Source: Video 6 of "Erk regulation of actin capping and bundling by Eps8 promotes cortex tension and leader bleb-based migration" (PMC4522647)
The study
The authors place human A375 melanoma cells, which carry the B-Raf V600E mutation that activates the Raf/MEK/Erk pathway, in a non-adhesive confined space, and test how Erk signalling and the actin capping and bundling protein Eps8 relate to the actin cortex, blebbing and migration. They call the single largest bleb of a cell its 'leader bleb'.

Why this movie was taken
It is part of the tests of Erk pathway activity. One live A375 cell is confined between uncoated glass and an agar pad. FusionRed-F-tractin (red) reports actin filaments; EGFP-myosin II regulatory light chain (RLC, green) reports myosin II. When the word 'U0126' appears, 10 µM U0126 is perfused into the medium to inhibit MEK/Erk; frames before that are untreated. Single panel, spinning disk confocal, ventral Z-plane, two-colour overlay. 31 frames, printed clock from 0 to 60 min, so about 2 min apart. Scale bar 5 µm.

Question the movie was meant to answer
Do cell shape, blebs, and the distribution of actin and myosin II change after the inhibitor is added, and if so how, where and how soon?

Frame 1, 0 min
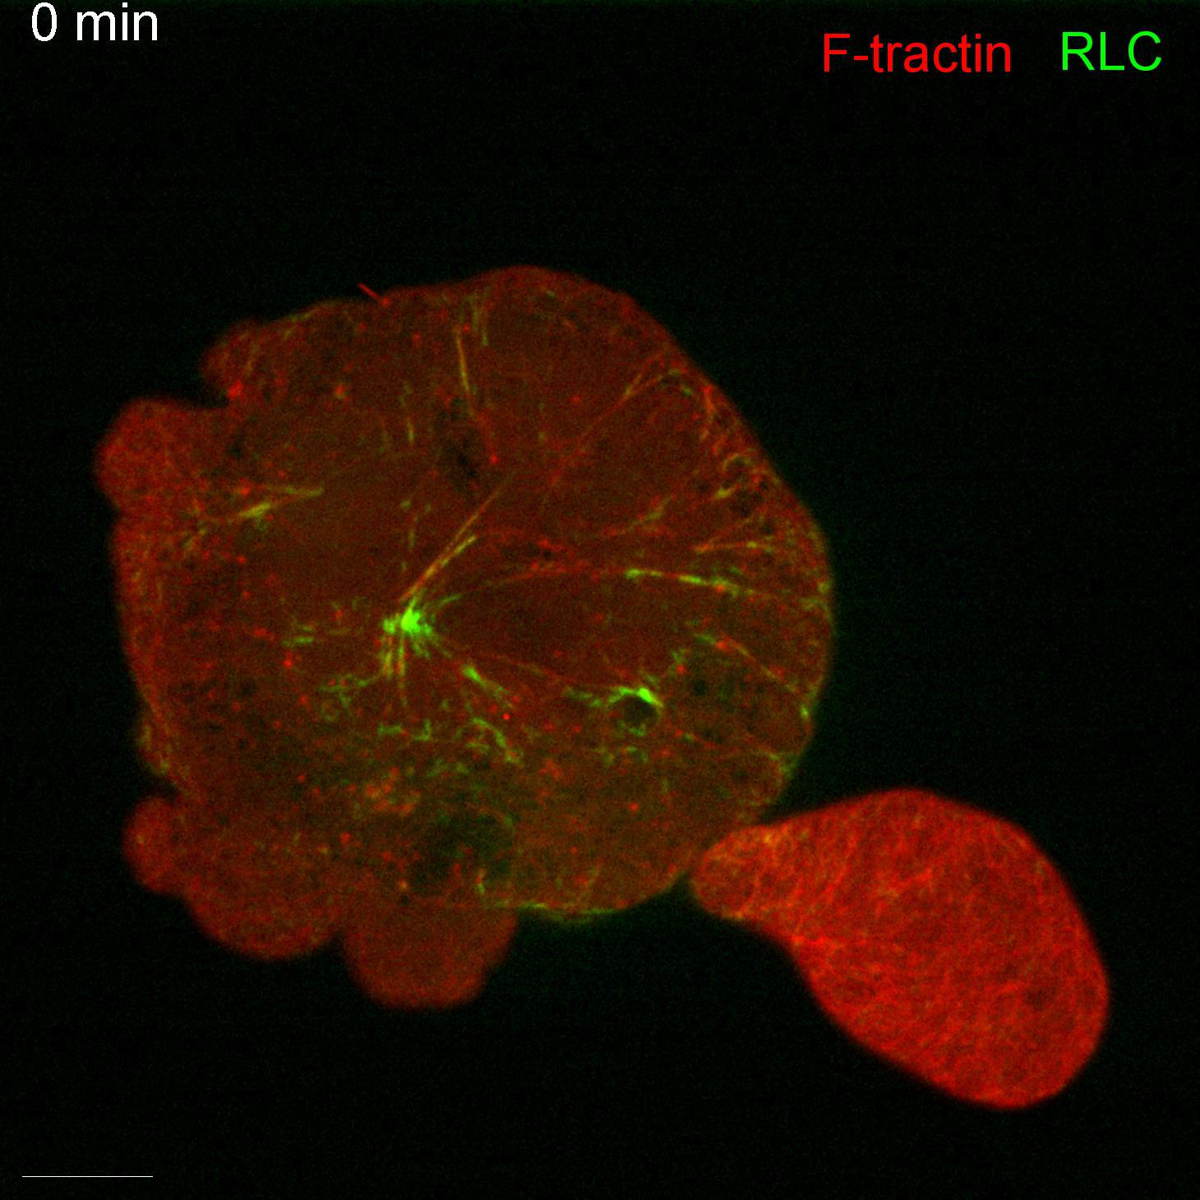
This untreated melanoma cell is polarised into a broad, round body and one very large leader bleb, joined by a narrow neck. Flattened between surfaces it cannot grip, such a cell changes shape mainly through its cortex, the thin actin shell under the membrane. Myosin II pulls on actin to raise tension and pressure, and where membrane detaches from the cortex or the cortex gives way, cytoplasm pushes out a bleb. Work on other confined cells shows that a large bleb can persist as its cortex flows back toward the neck.

The leader bleb, roughly 16 µm long, is filled with a dense F-tractin meshwork at this ventral plane, so its cortex is rich in actin filaments. RLC is sparse over most of it and slightly stronger near the neck. In the body, F-tractin is dimmer, and myosin II gathers in bundles along actin fibres, in a star-like focus, and beside a dark, probably vacuolar, inclusion. Several smaller blebs bulge from the body margin away from the leader bleb, so pressure is being released at more than one site.

B-Raf V600E should keep Erk active here. U0126 will test whether that activity sustains this actin-rich bleb and the myosin arrangement; one frame cannot show flow or bleb turnover.

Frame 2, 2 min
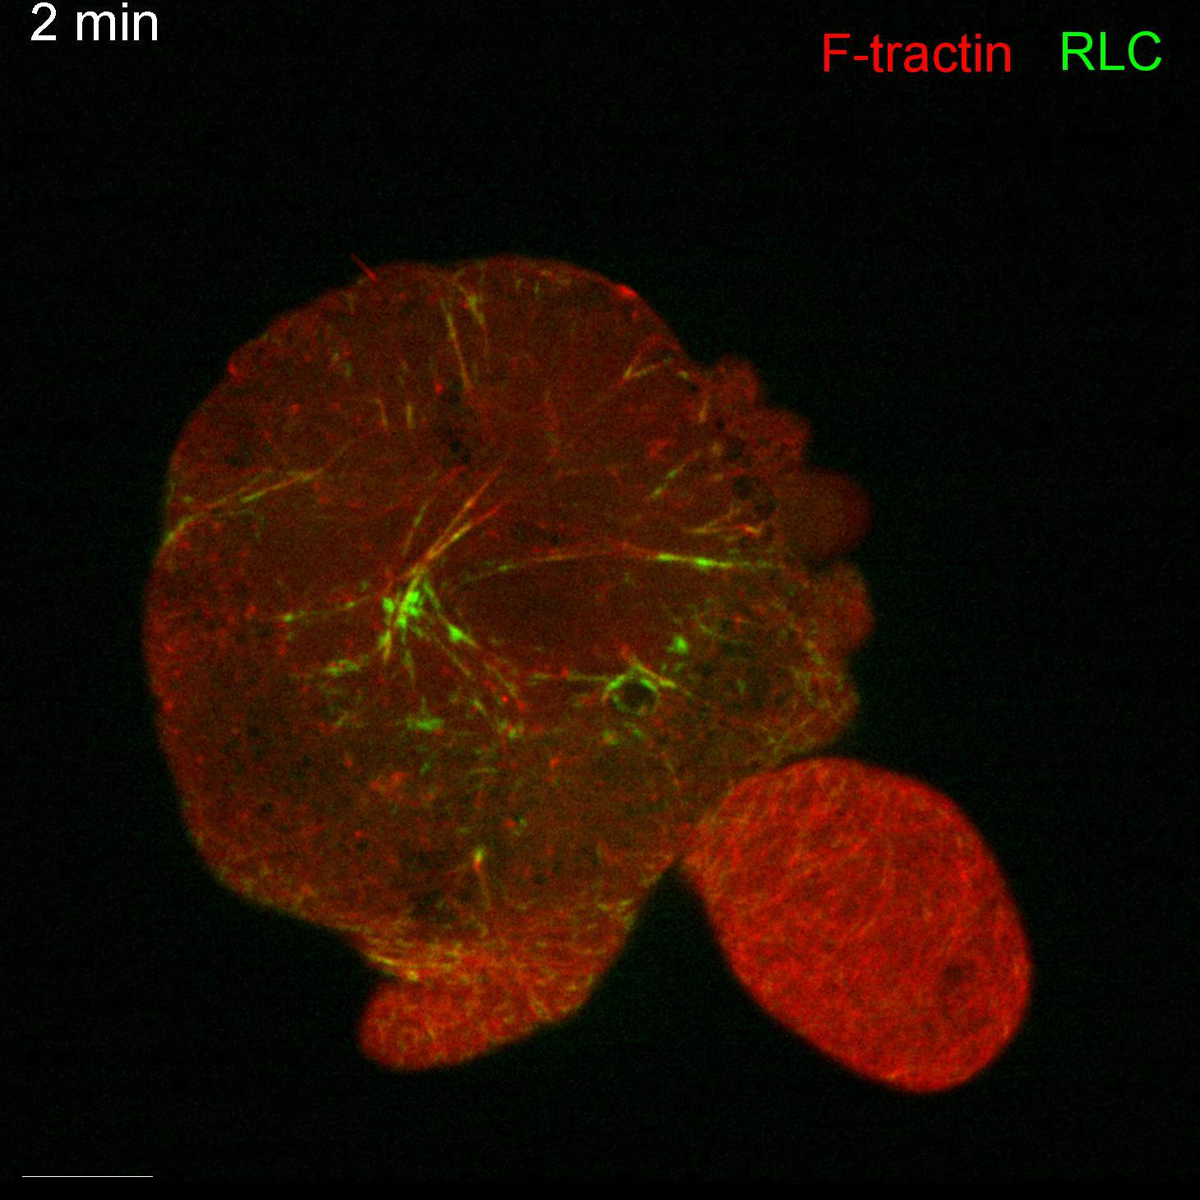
Before any inhibitor, the cell is turning over its small blebs while keeping its leader bleb. Within two minutes the blebs on the margin away from the leader bleb have been pulled in, leaving a smooth edge, and a cluster has pushed out on the formerly smooth margin just beside it. The largest of these is dim for F-tractin, as expected of a fresh bleb that has built little cortex. The lower bleb now carries more F-tractin, with arcs of actin and RLC across its base. Probably its cortex has reassembled and recruited myosin II, which could retract it or flow toward the body; two frames cannot separate these.

The leader bleb stays actin-rich but is shorter and rounder, its tapered neck replaced by a broader junction with the body, and faint RLC streaks mark its near half. The myosin focus and the RLC around the vacuole-like inclusion persist. This much remodelling in two minutes is the untreated baseline against which U0126 must be judged.

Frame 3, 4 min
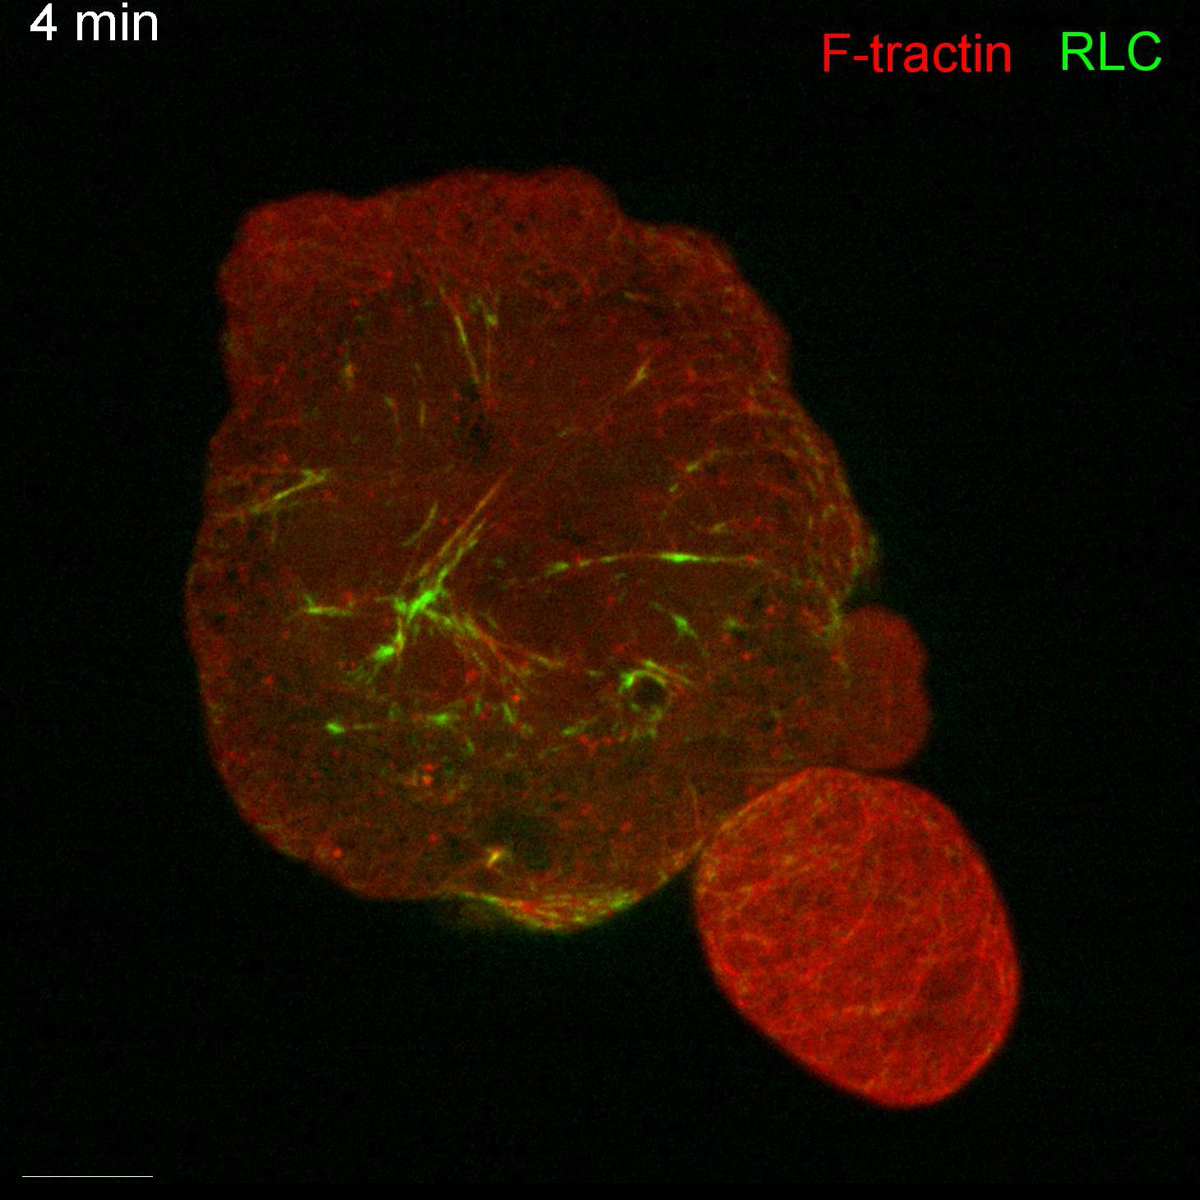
The untreated cell completes one bleb cycle and starts others. The lower bleb has been pulled in, leaving a compact crescent of actin bundles and RLC where its base was. This favours retraction for the arcs noted at 2 min: myosin II probably contracted the rebuilt cortex and drew the membrane back. The blebs on the margin above the leader bleb have also largely flattened, and nested actin arcs with some RLC now lie behind that edge.

Meanwhile, the opposite end of the body has swollen outward by about 3 µm into broad lobes with little RLC, and a smooth, RLC-poor bleb has emerged beside the leader bleb. Cytoplasm pushed out of retracting blebs may help fill these new sites, though flow is not visible.

The leader bleb persists through this turnover. Its actin meshwork looks coarser, with a sharper rim, and its connection to the body is hard to trace in this plane. The central myosin focus stays in place but changes from a compact star to a short bar, with a second RLC clump at the end of one of its fibres, so this ventral myosin also remodels without any drug.

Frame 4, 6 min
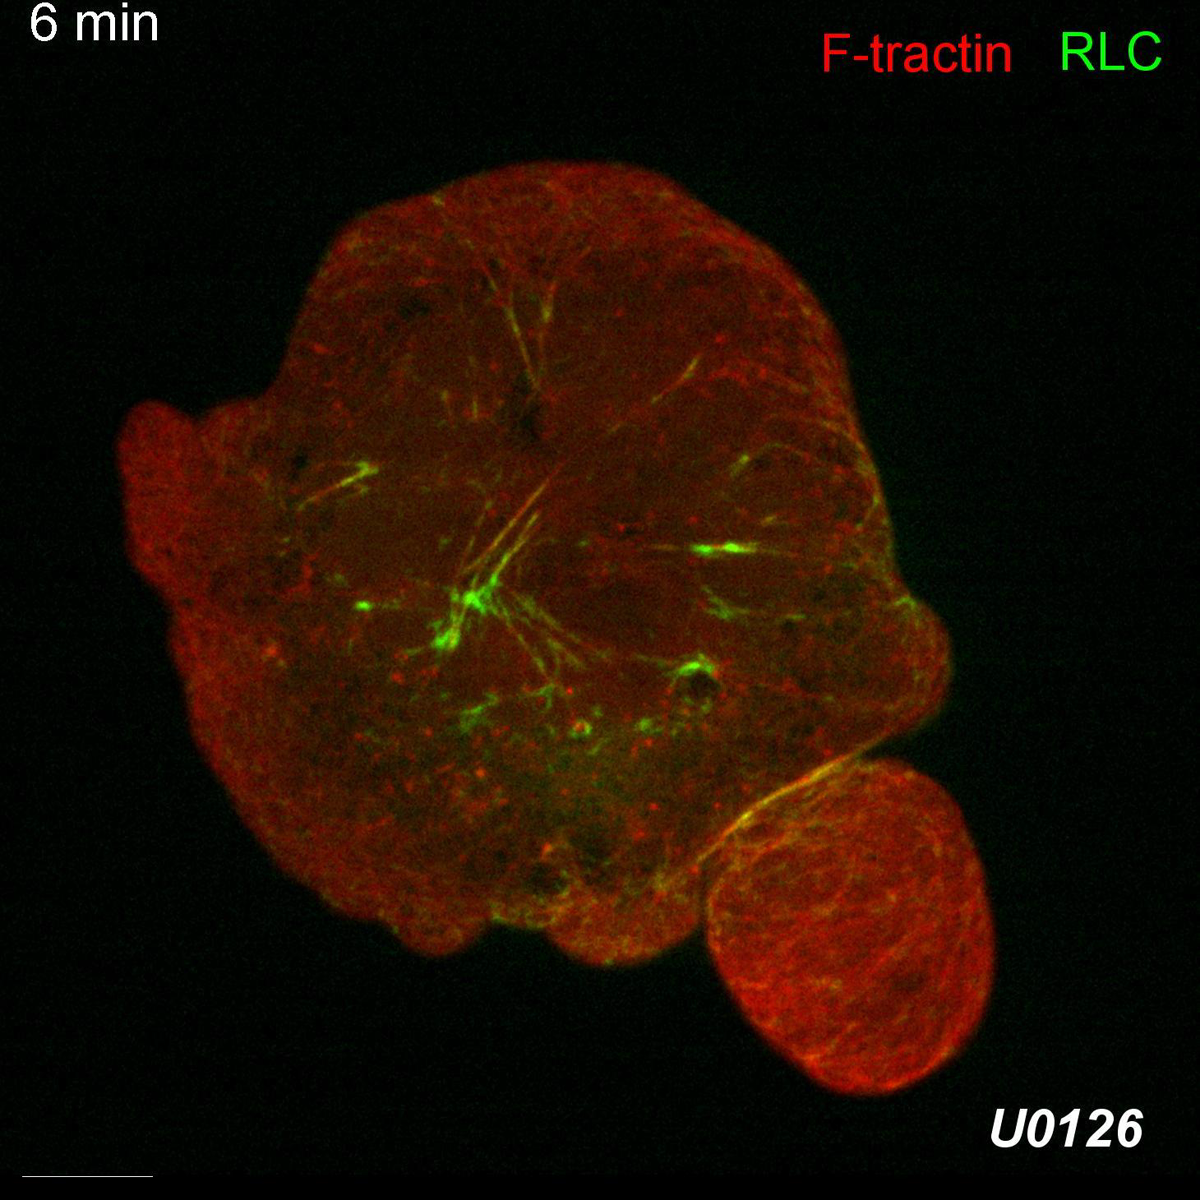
U0126 is marked for the first time, but the cell is still doing what it did untreated: retracting blebs at some sites and forming them at others. The lobes at the far end have merged into a smooth edge backed by actin arcs with faint RLC, while a new RLC-poor bleb protrudes from the flank away from the leader bleb. The actomyosin crescent on the lower margin has given way to small blebs, and the bleb beside the leader bleb has broadened into a shoulder of the body.

The newest structure is a cable of F-tractin and RLC, about 8 µm long, along the body margin facing the leader bleb. It probably bears tension at the neck. The myosin focus, neighbouring fibres and inclusion have shifted together about 2 µm toward that flank, but the leader bleb has not, so internal displacement is likelier than stage drift.

The leader bleb has already begun to shrink: its area in this plane falls by about a sixth in two minutes, from 124 to 104 µm², its F-tractin dims somewhat, and RLC streaks become clearer in the half facing the body. This starts so close to the first drug label, in a bleb that was already changing shape untreated, that nothing here can yet be assigned to MEK inhibition.

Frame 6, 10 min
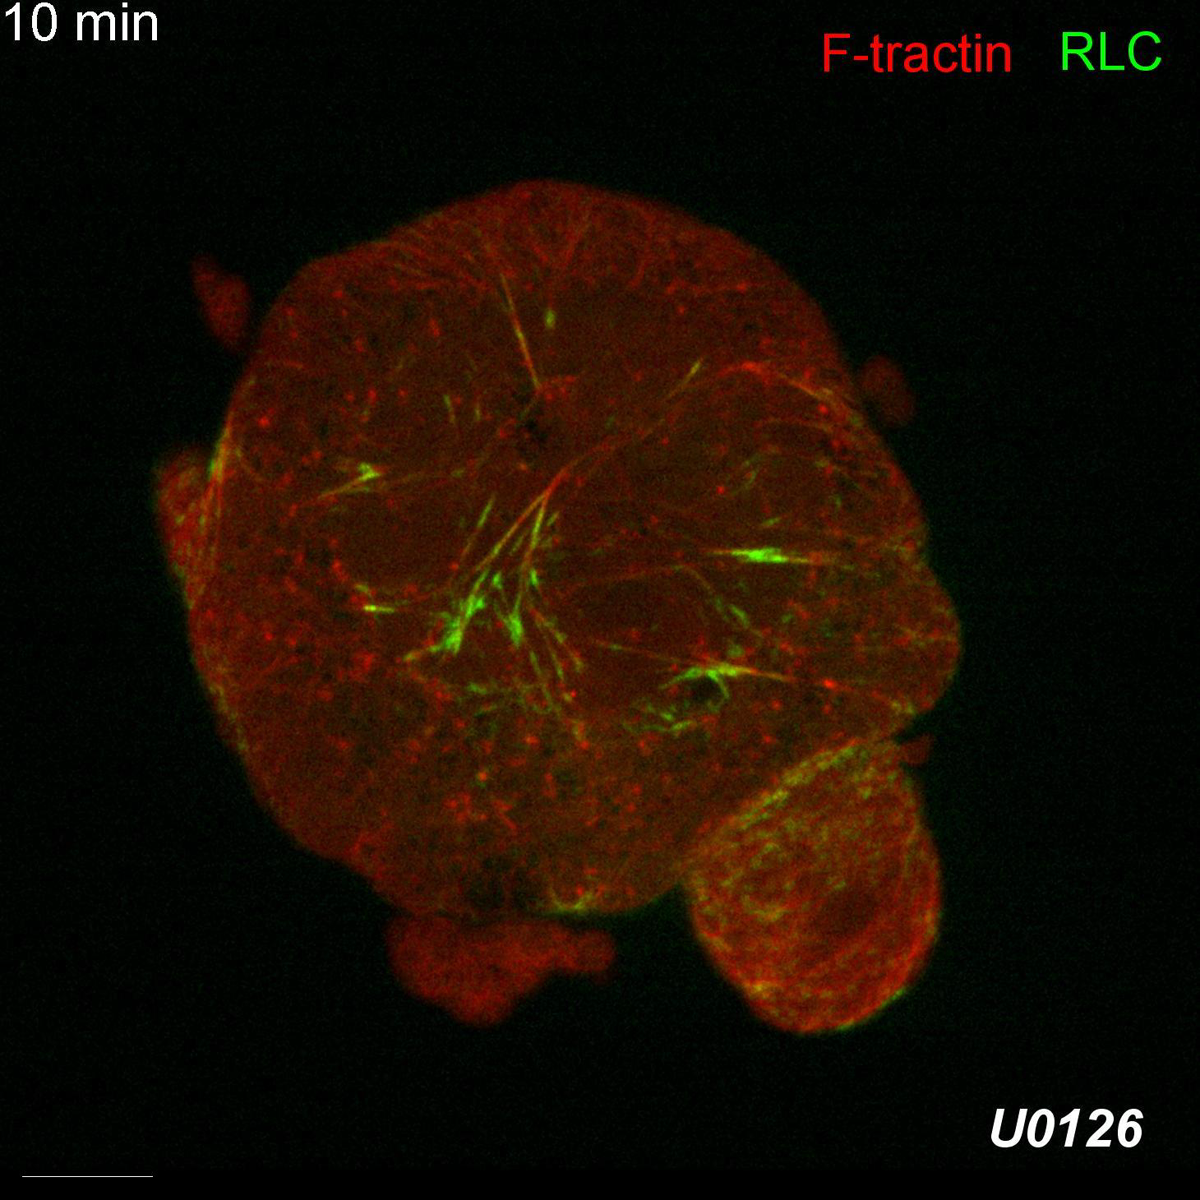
Four minutes after U0126 first appears, the leader bleb is shrinking further and its myosin II is concentrating. It persists through 8 min at nearly full length but narrower, with RLC denser on its body-facing side. By 10 min its area in this plane is about 77 µm², a quarter below its 6 min value, and RLC forms a network across much of its cortex, with a patch on the distal rim. Its total RLC signal changes by only about a tenth, so the cortex is probably compacting around myosin it already holds rather than drawing in much more. F-tractin moves the other way: it dims by about a fifth per area, against about a twentieth in the body, too much for bleaching alone, so the bleb is probably losing actin filaments as its cortex contracts. A change in the focal plane could add to this. The neck cable has broken up into a broader, mottled band.

Small blebs still cycle. The lower margin is smooth at 8 min, then ragged, RLC-poor blebs appear beyond it and along both flanks, probably joined to the body out of plane. The old flank bleb retracts behind actomyosin arcs, while the central myosin focus loosens into separate bundles.

The concentration of myosin in the leader bleb is a candidate drug response, but it continues a trend already begun when the label appeared.

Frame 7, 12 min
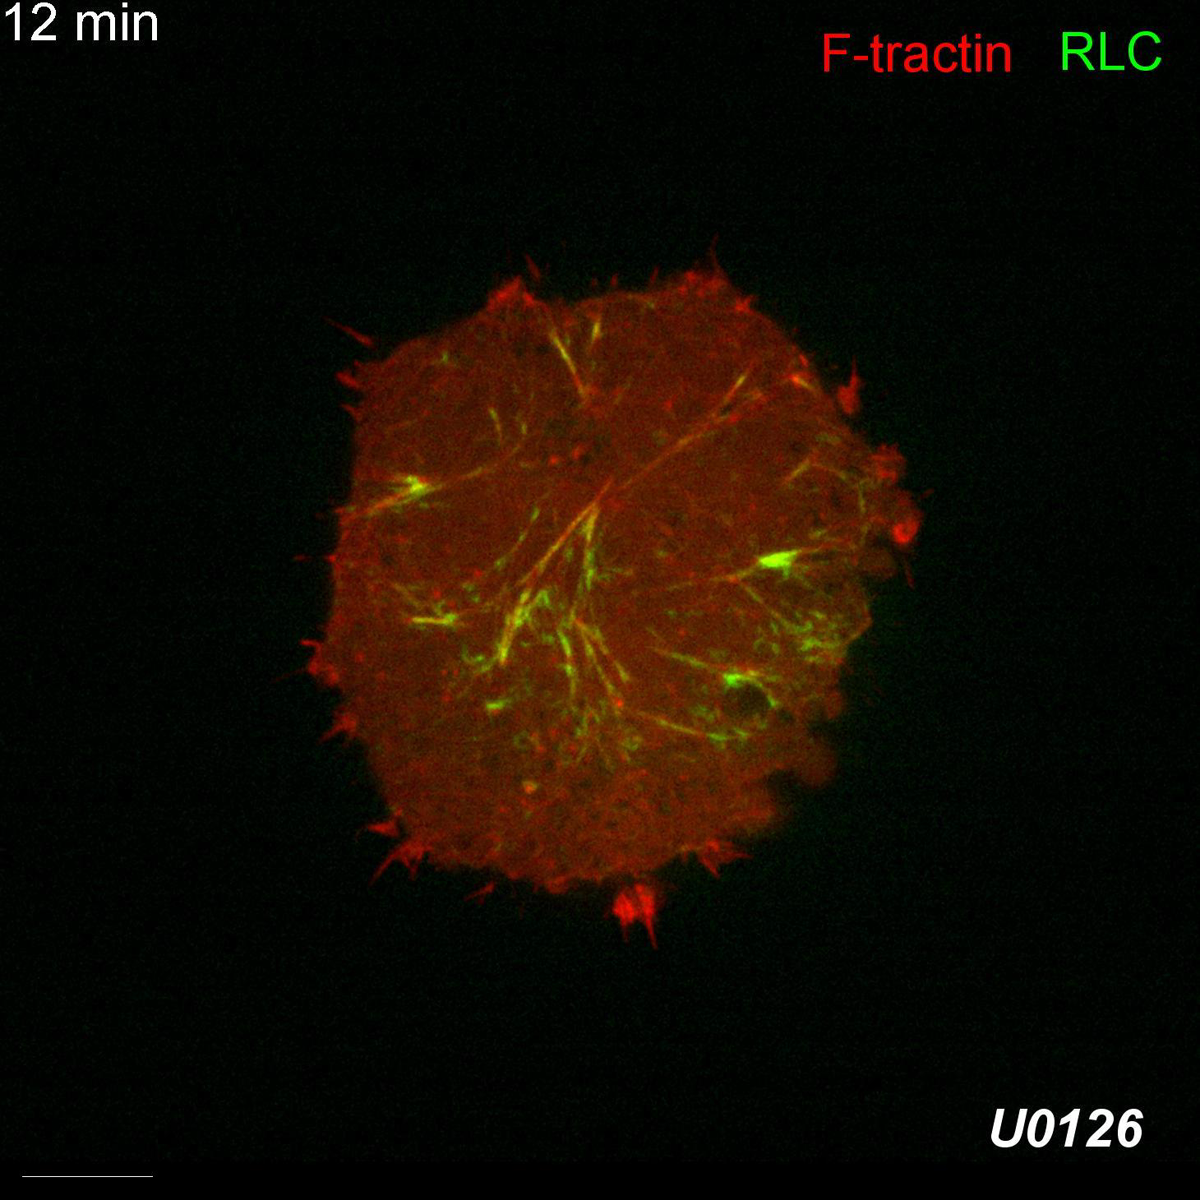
Six minutes after U0126 first appears, the cell has lost its polarised shape: the leader bleb is gone from this plane and the body's footprint has shrunk to a little under two-thirds of its area, from about 660 to 420 µm² (equivalent diameter 29 to 23 µm). The dense myosin network in the bleb at 10 min fits contraction, but its withdrawal into the body was not captured.

The interior barely compacts. Landmark actomyosin fibres and the inclusion stay, on average, within about 5% of their earlier spacing, while diffuse F-tractin and RLC both brighten by roughly a third. The periphery was therefore probably withdrawn or lifted, making the cell taller, rather than the whole network contracting. RLC meshwork gathers inside the retracted shoulder, and a few soft, RLC-poor lobes remain near the former neck.

Elsewhere, the margin now bears F-tractin-rich, RLC-poor spikes that lie well within the area the cell has just vacated, as retraction fibres would, though filopodia-like bundles are possible.

Erk inhibition could weaken the cortical state supporting large blebs, but so abrupt and global a change could also reflect perfusion loosening the confinement.

